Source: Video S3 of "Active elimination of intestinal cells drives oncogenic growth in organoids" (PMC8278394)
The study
The authors grow normal (wild-type) mouse small intestine cells and mouse intestinal cancer cells, separately or together, as 3D organoids in a basement membrane gel, and test whether and how the two populations affect each other.

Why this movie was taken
It is the mixed-culture movie of a set of three; the other two show pure wild-type and pure cancer organoids. Small clumps of both cell types were combined (2 wild-type : 1 cancer), concentrated so that they join into mixed organoids, and plated in gel. Wild-type cells carry membrane-bound tdTomato (magenta). Cancer cells (Villin-CreERT2, Apc fl/fl, Kras G12D/WT, Trp53 fl/R172H) have nuclei marked by H2B-Cerulean3 (green); the line also carries Dendra2. No drug is mentioned for this movie. Single panel, live confocal imaging shown as a 3D reconstruction. The printed clock runs from 0 h (start of filming, not of mixing) to 55 h, about 1 h per frame. Scale bar probably 50 µm, as in the matching figure.

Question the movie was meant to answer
When wild-type and cancer cells share one organoid, what happens to each population over time?

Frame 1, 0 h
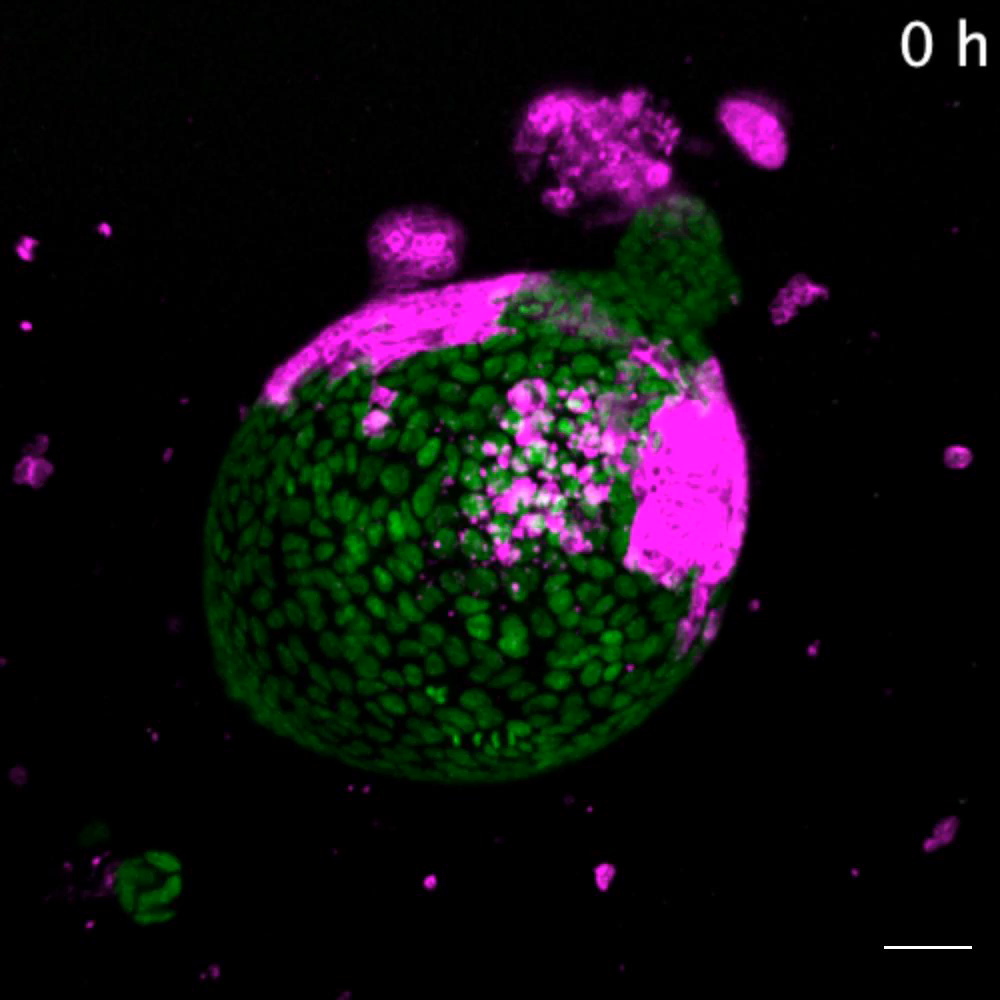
This organoid is one epithelium built from two genotypes. In healthy intestine, a single-layered sheet renews itself from Wnt-dependent stem cells, and differentiated cells are eventually shed into the lumen. In the cancer cells, loss of Apc keeps Wnt signalling on, while Kras G12D and altered p53 favour growth and survival. The experiment asks whether wild-type cells can hold their place beside such neighbours, or whether contact changes the fate of either population.

At the start of filming the two populations already share a large cyst, roughly 300 µm across if the bar is 50 µm. Cancer cells, seen by their H2B-Cerulean3 nuclei, form most of its wall. A rounded cancer-only body sits against the upper outer wall; it could be an outgrowth or a small separate organoid lying alongside. Wild-type cells persist as two main coherent, tdTomato-rich patches, so they are integrated but segregated. They are the minority despite the 2:1 mix, though single organoids can differ in starting composition and growth before filming is unseen.

Rounded, fragmented tdTomato-positive bodies cluster within the cyst outline, probably dead wild-type cells shed into the lumen. Some cancer-marker signal lies among them, so cancer cells may be shed too, or wall nuclei may overlap in projection. Since normal turnover also fills lumens, this alone does not show competition. Small wild-type-only bodies nearby offer an informal comparison.

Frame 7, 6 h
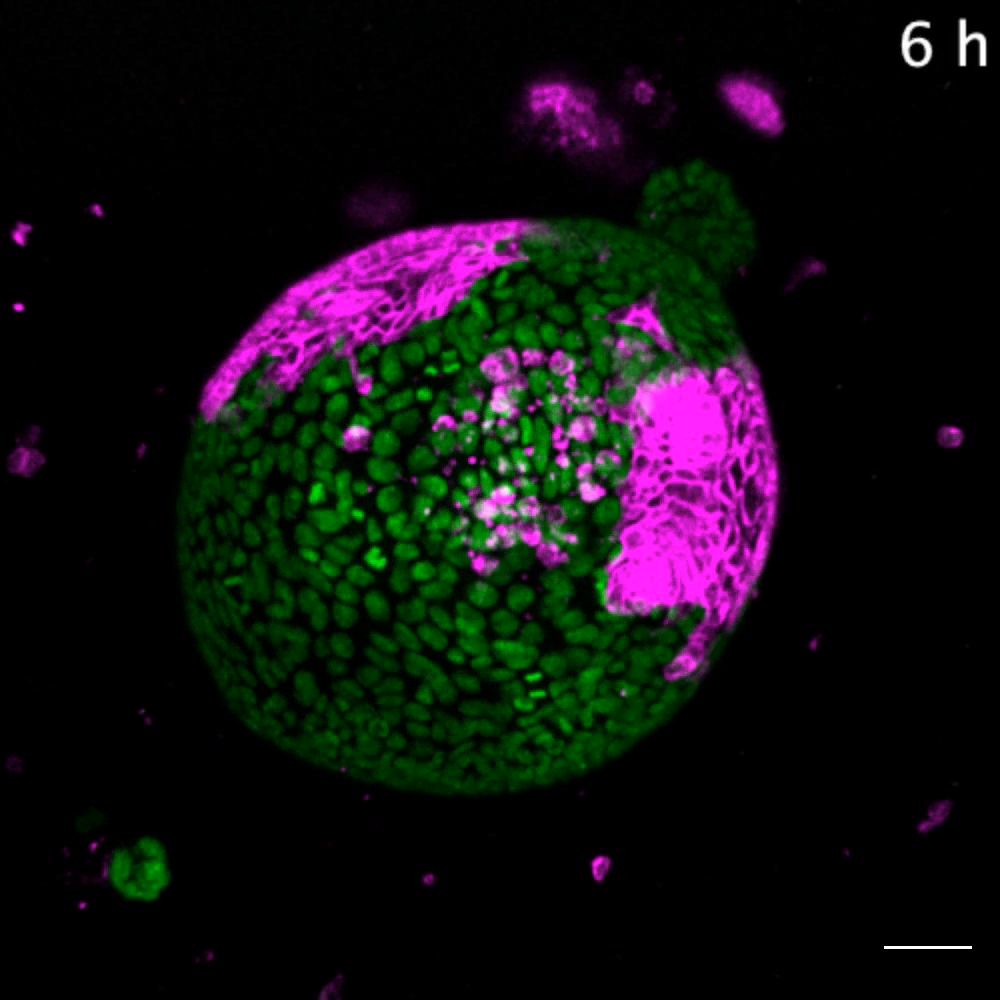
The mixed cyst is inflating while its cancer cells divide. Over six hours its diameter grows by roughly a tenth, steadily rather than in a jump, probably because the epithelium pumps ions and water follows into the lumen. Paired, condensed H2B-Cerulean3 bars, including a clear pair low in the wall at 6 h, mark cancer cells separating their chromosomes, so proliferation adds wall cells as it stretches.

Wild-type cells are not visibly losing ground yet. Both patches stay coherent and cover more of the visible wall, and their membranes now resolve as a net of elongated cells. Stretching could explain this, as could division, which the membrane marker cannot easily show, or a slight turn of the cyst. Part of the change is only that the tdTomato signal, saturated at 0 h, has dimmed enough to show outlines. Small tdTomato-positive extensions and a nearly isolated wild-type piece persist at the borders with cancer cells.

The luminal bodies remain without an obvious new wave of shedding. Nearby wild-type bodies fade, but they may be dying or leaving the imaged depth.

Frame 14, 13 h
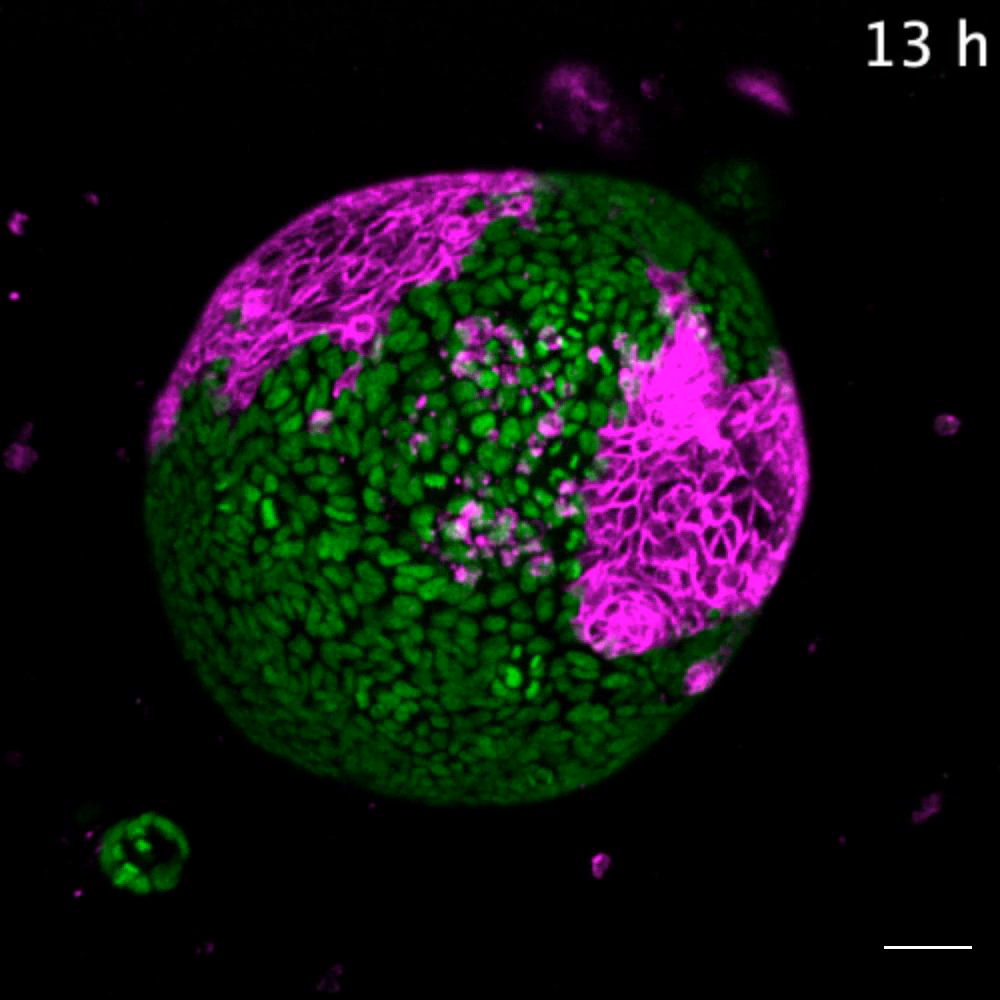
Wild-type cells are flattening and spreading as the shared cyst inflates, so they gain visible area without clear evidence of gaining cells. The cyst widens by about another tenth, while the visible area of the right-hand patch grows by about a third and that of the left by over half, though the left is also turning into view. The right patch's compact tdTomato-rich middle opens into a net of broad polygonal cells, leaving two denser foci, the lower now swirl-like. These foci may be thicker, crypt-like remnants being drawn into the sheet by luminal pressure, although a turn of the cyst could also expose more of the patch.

Cancer cells keep dividing, with condensed plates and separating pairs at several places in the wall. The wild-type border is being remodelled: the tail below the right patch has broken away as a small island among cancer cells, while the slender upper piece is now broadly continuous with its patch. Isolation could precede loss, but that is not shown.

Luminal bodies become sparser or dimmer, so no shedding wave is evident. The rounded cancer body against the upper wall dims as the cyst pushes it outward, without visibly fusing, so it was probably a separate organoid leaving the imaged depth. Another nearby cancer-only organoid grows and opens a lumen, showing that cyst formation does not require wild-type cells.

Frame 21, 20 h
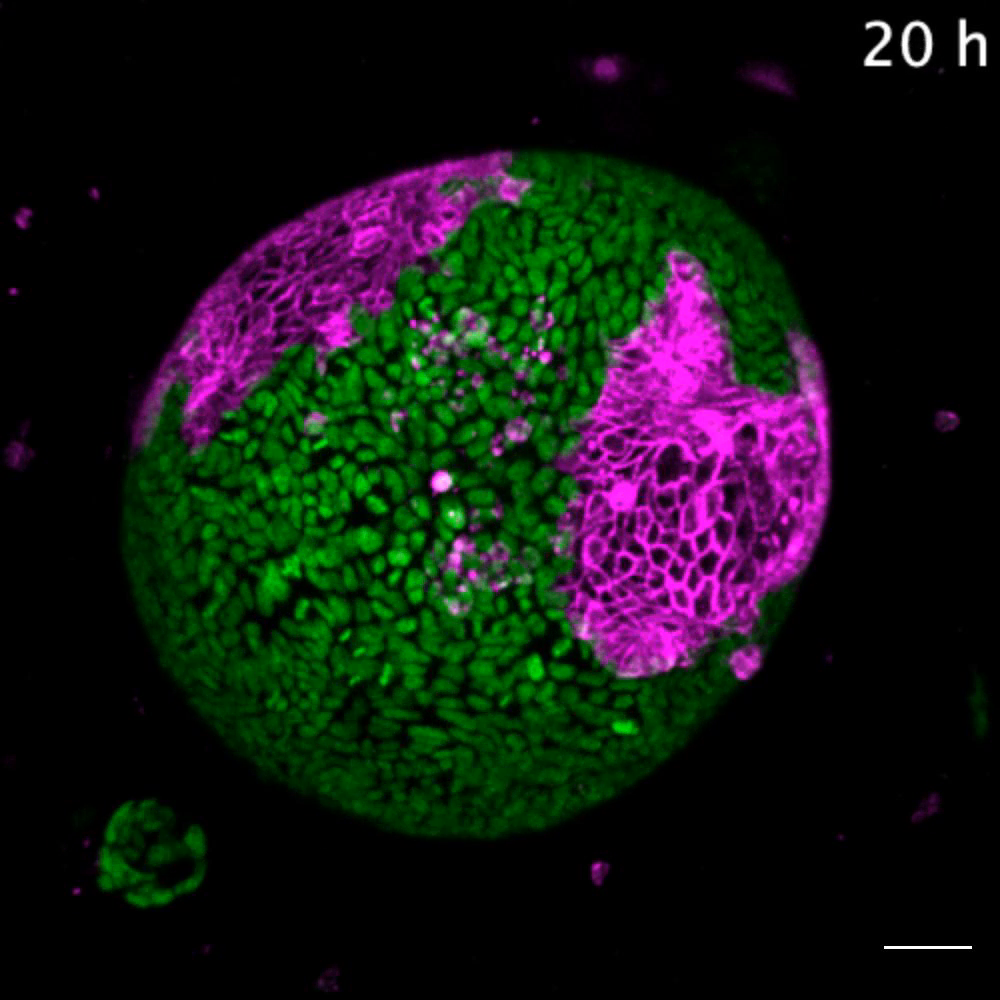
Wild-type cells are still being drawn from compact clusters into the shared sheet, and neither patch is being overrun. As the cyst widens by another 6% or so, the visible area of the right patch grows by about a quarter: its dense upper focus loosens into a fan of elongated cells. The lower swirl flattens late in the interval, supporting the idea of thicker remnants yielding to stretch. The neighbouring polygonal cells stay in a continuous net, so the epithelium holds together.

Individual wild-type cells may be leaving. A compact tdTomato-rich body appears abruptly among the luminal bodies by 14 h and persists, probably a recently shed, dying cell. Another appears within the right patch at 20 h, but a single frame cannot separate extrusion from mitotic rounding. The left patch looks narrower, perhaps through early loss or because it has turned toward the cyst's edge.

Cancer cells keep dividing, and the isolated wild-type island survives. The nearby cancer-only organoid grows proportionally faster, by about a fifth.

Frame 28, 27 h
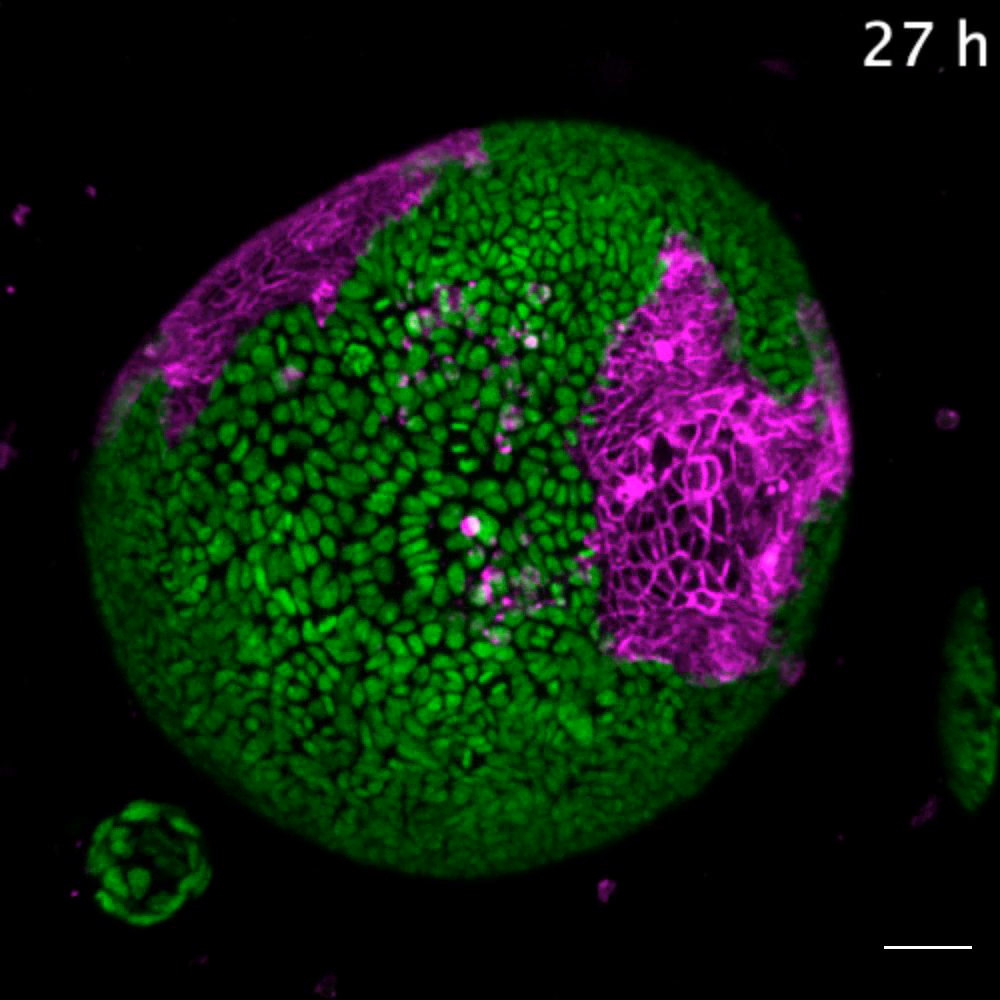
The balance is starting to tip: the cancer wall keeps expanding while wild-type cells stop keeping pace. The cyst widens by nearly another tenth, and condensed plates and pairs of H2B-Cerulean3 nuclei show cancer cells still dividing. The right wild-type patch hardly changes in width. A cancer strip widens along its lower outer side, while on the inner side its pointed margin becomes straighter and the bordering cells narrower. Cancer growth may be compressing this border, though wild-type contraction or a change in viewing angle could contribute. The left patch thins again, but it lies on the curved edge, so loss remains uncertain.

Within the right patch, the upper dense fan opens into a fine net, so remodelling continues. The tdTomato-rich body seen there at 20 h persists for seven hours, too long for ordinary mitotic rounding, and is more likely a dying or extruding cell. Another compact body has formed in the upper fan by 27 h. These suggest occasional wild-type loss, without a shedding wave.

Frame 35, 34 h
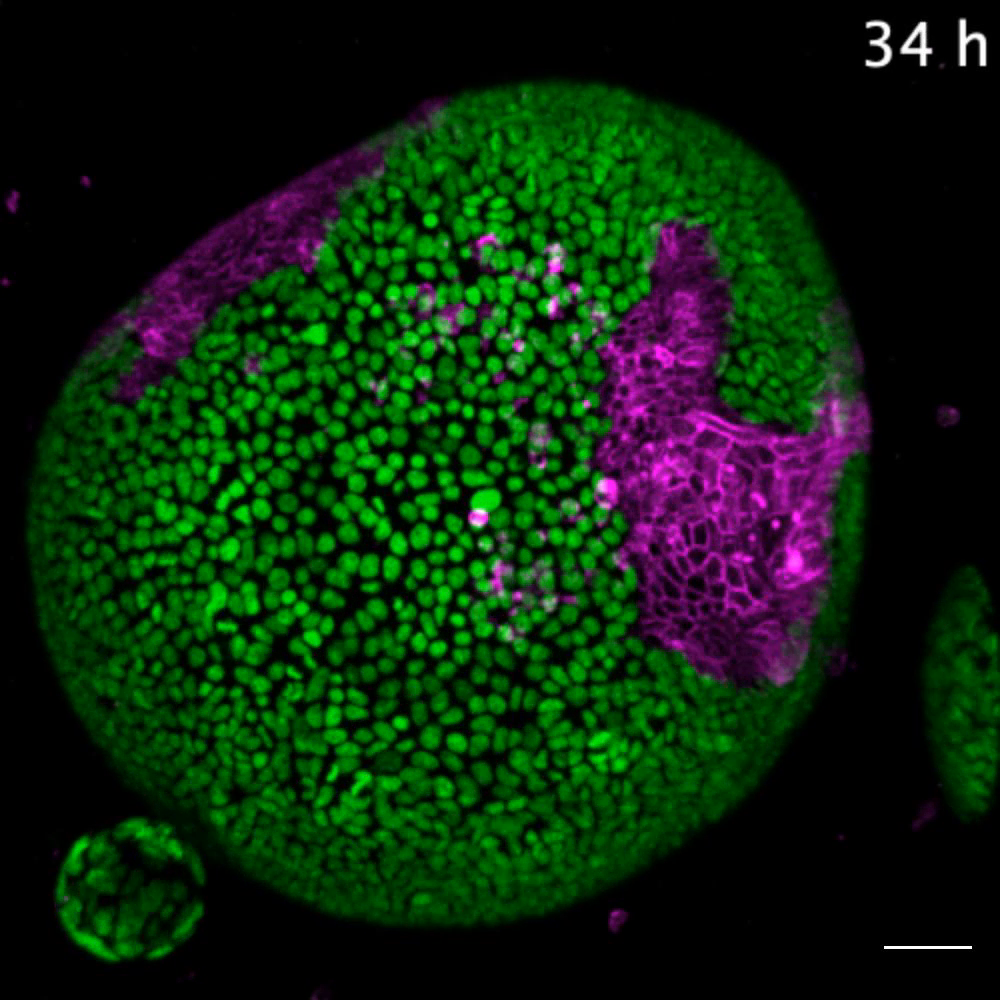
Wild-type cells are now clearly losing their share of the epithelium. The cyst widens by another tenth, so its wall must grow by about a fifth, yet the right patch loses nearly a tenth of its visible area. Its inner border shifts outward, its upper arm narrows, and the cancer wedge above its outer tail broadens. Wild-type cells along that wedge lie flat against a smooth edge, suggesting compression or border tension. The left patch also shortens and thins, though its curved position still exaggerates this.

Wild-type loss continues cell by cell. The body inside the inner border ends up at the patch edge as the border slides past, supporting a shed cell lying in the lumen. In the upper arm, membranes converge on the other compact body, as expected around an extruding cell. A further luminal body appears by 28 h, then seems to fragment.

Central cancer nuclei become rounder and more evenly spaced, yet as many fill each patch of wall as at 27 h. Because the wall has grown by a fifth, cancer cells must have been added about as fast as it expanded, rather than simply being stretched apart. One swollen, bright cancer body may be dying. The cancer-only neighbour grows by about a fifth.

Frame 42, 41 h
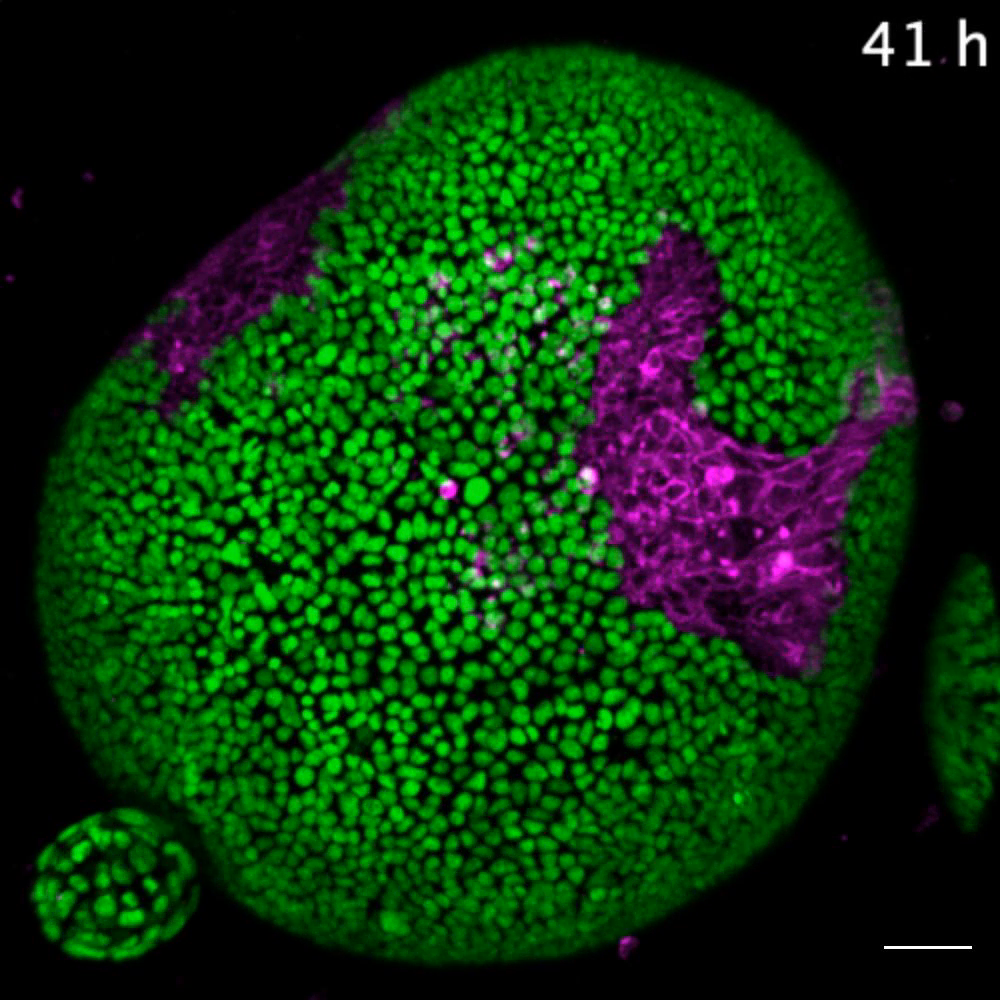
Wild-type loss now reaches the patch interior. In the right patch, the regular net of polygonal cells breaks up within two to four hours. Dense tdTomato-rich bodies replace it, and membranes converge on some of them, as when neighbours close around a dying or extruding cell. The largest new body appears by 35 h and persists, against mitotic rounding. A broad, membrane-poor area opens between these bodies, probably a survivor stretched thin. The cyst keeps widening, by some 6 to 7%, so any breach must be small.

Cancer cells take up the growth. Their nuclei become smaller and pack about a quarter more densely even as the wall expands, so they are multiplying faster than it grows, while the right patch barely holds its area. Their wedge deepens into a rounded bulge, thinning the wild-type tail, and they advance around the lower inner corner, tapering the patch. Their pressure could drive this, or they could be filling space that dying cells vacate. The left patch also shortens, though curvature still complicates this.

The probable shed cell at the inner border remains beside the patch edge. The swollen cancer body also persists, without widespread cancer-cell loss.

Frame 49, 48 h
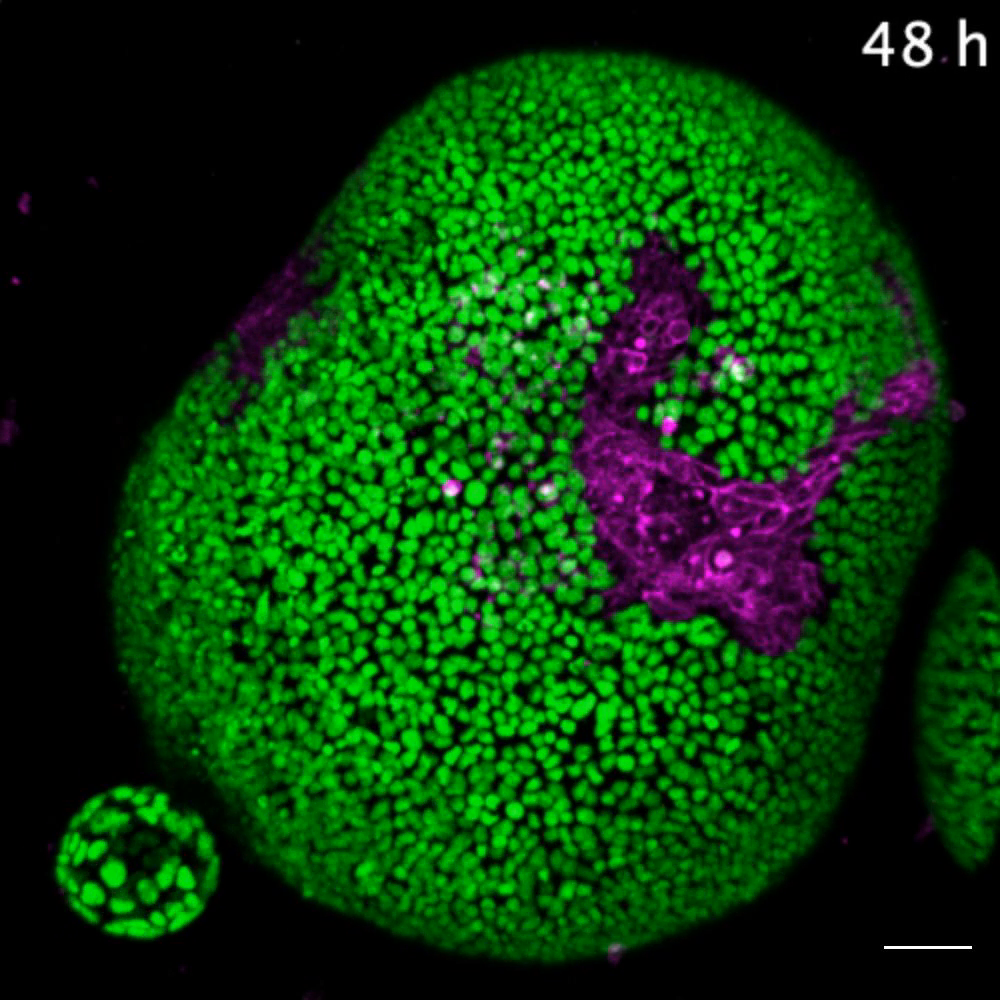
Wild-type tissue is now losing ground fast, even as the shared cyst stops inflating. After about 43 h the cyst narrows gradually, by roughly 4 to 5% overall, without sudden collapse. Fluid may be leaking where dying cells weaken the seal, or secretion may have slowed, though turning or reshaping could contribute. Stretching of the whole wall can no longer explain the cancer cells' gains.

The right patch loses about a fifth of its visible area. The cancer bulge undercuts its upper arm, roughly halving its neck, and the tail thins to drawn-out strands. The left patch loses well over half its visible area, although it is turning out of view along the retreating edge.

Wild-type cells also keep leaving one by one. A tdTomato-rich body appears beyond the border by 42 h and persists, probably an expelled cell, and mixed debris gathers nearby from about 44 h. The body at the inner border separates from the patch, as expected of a shed cell lying in the lumen. Survivors still form a connected sheet around the membrane-poor area.

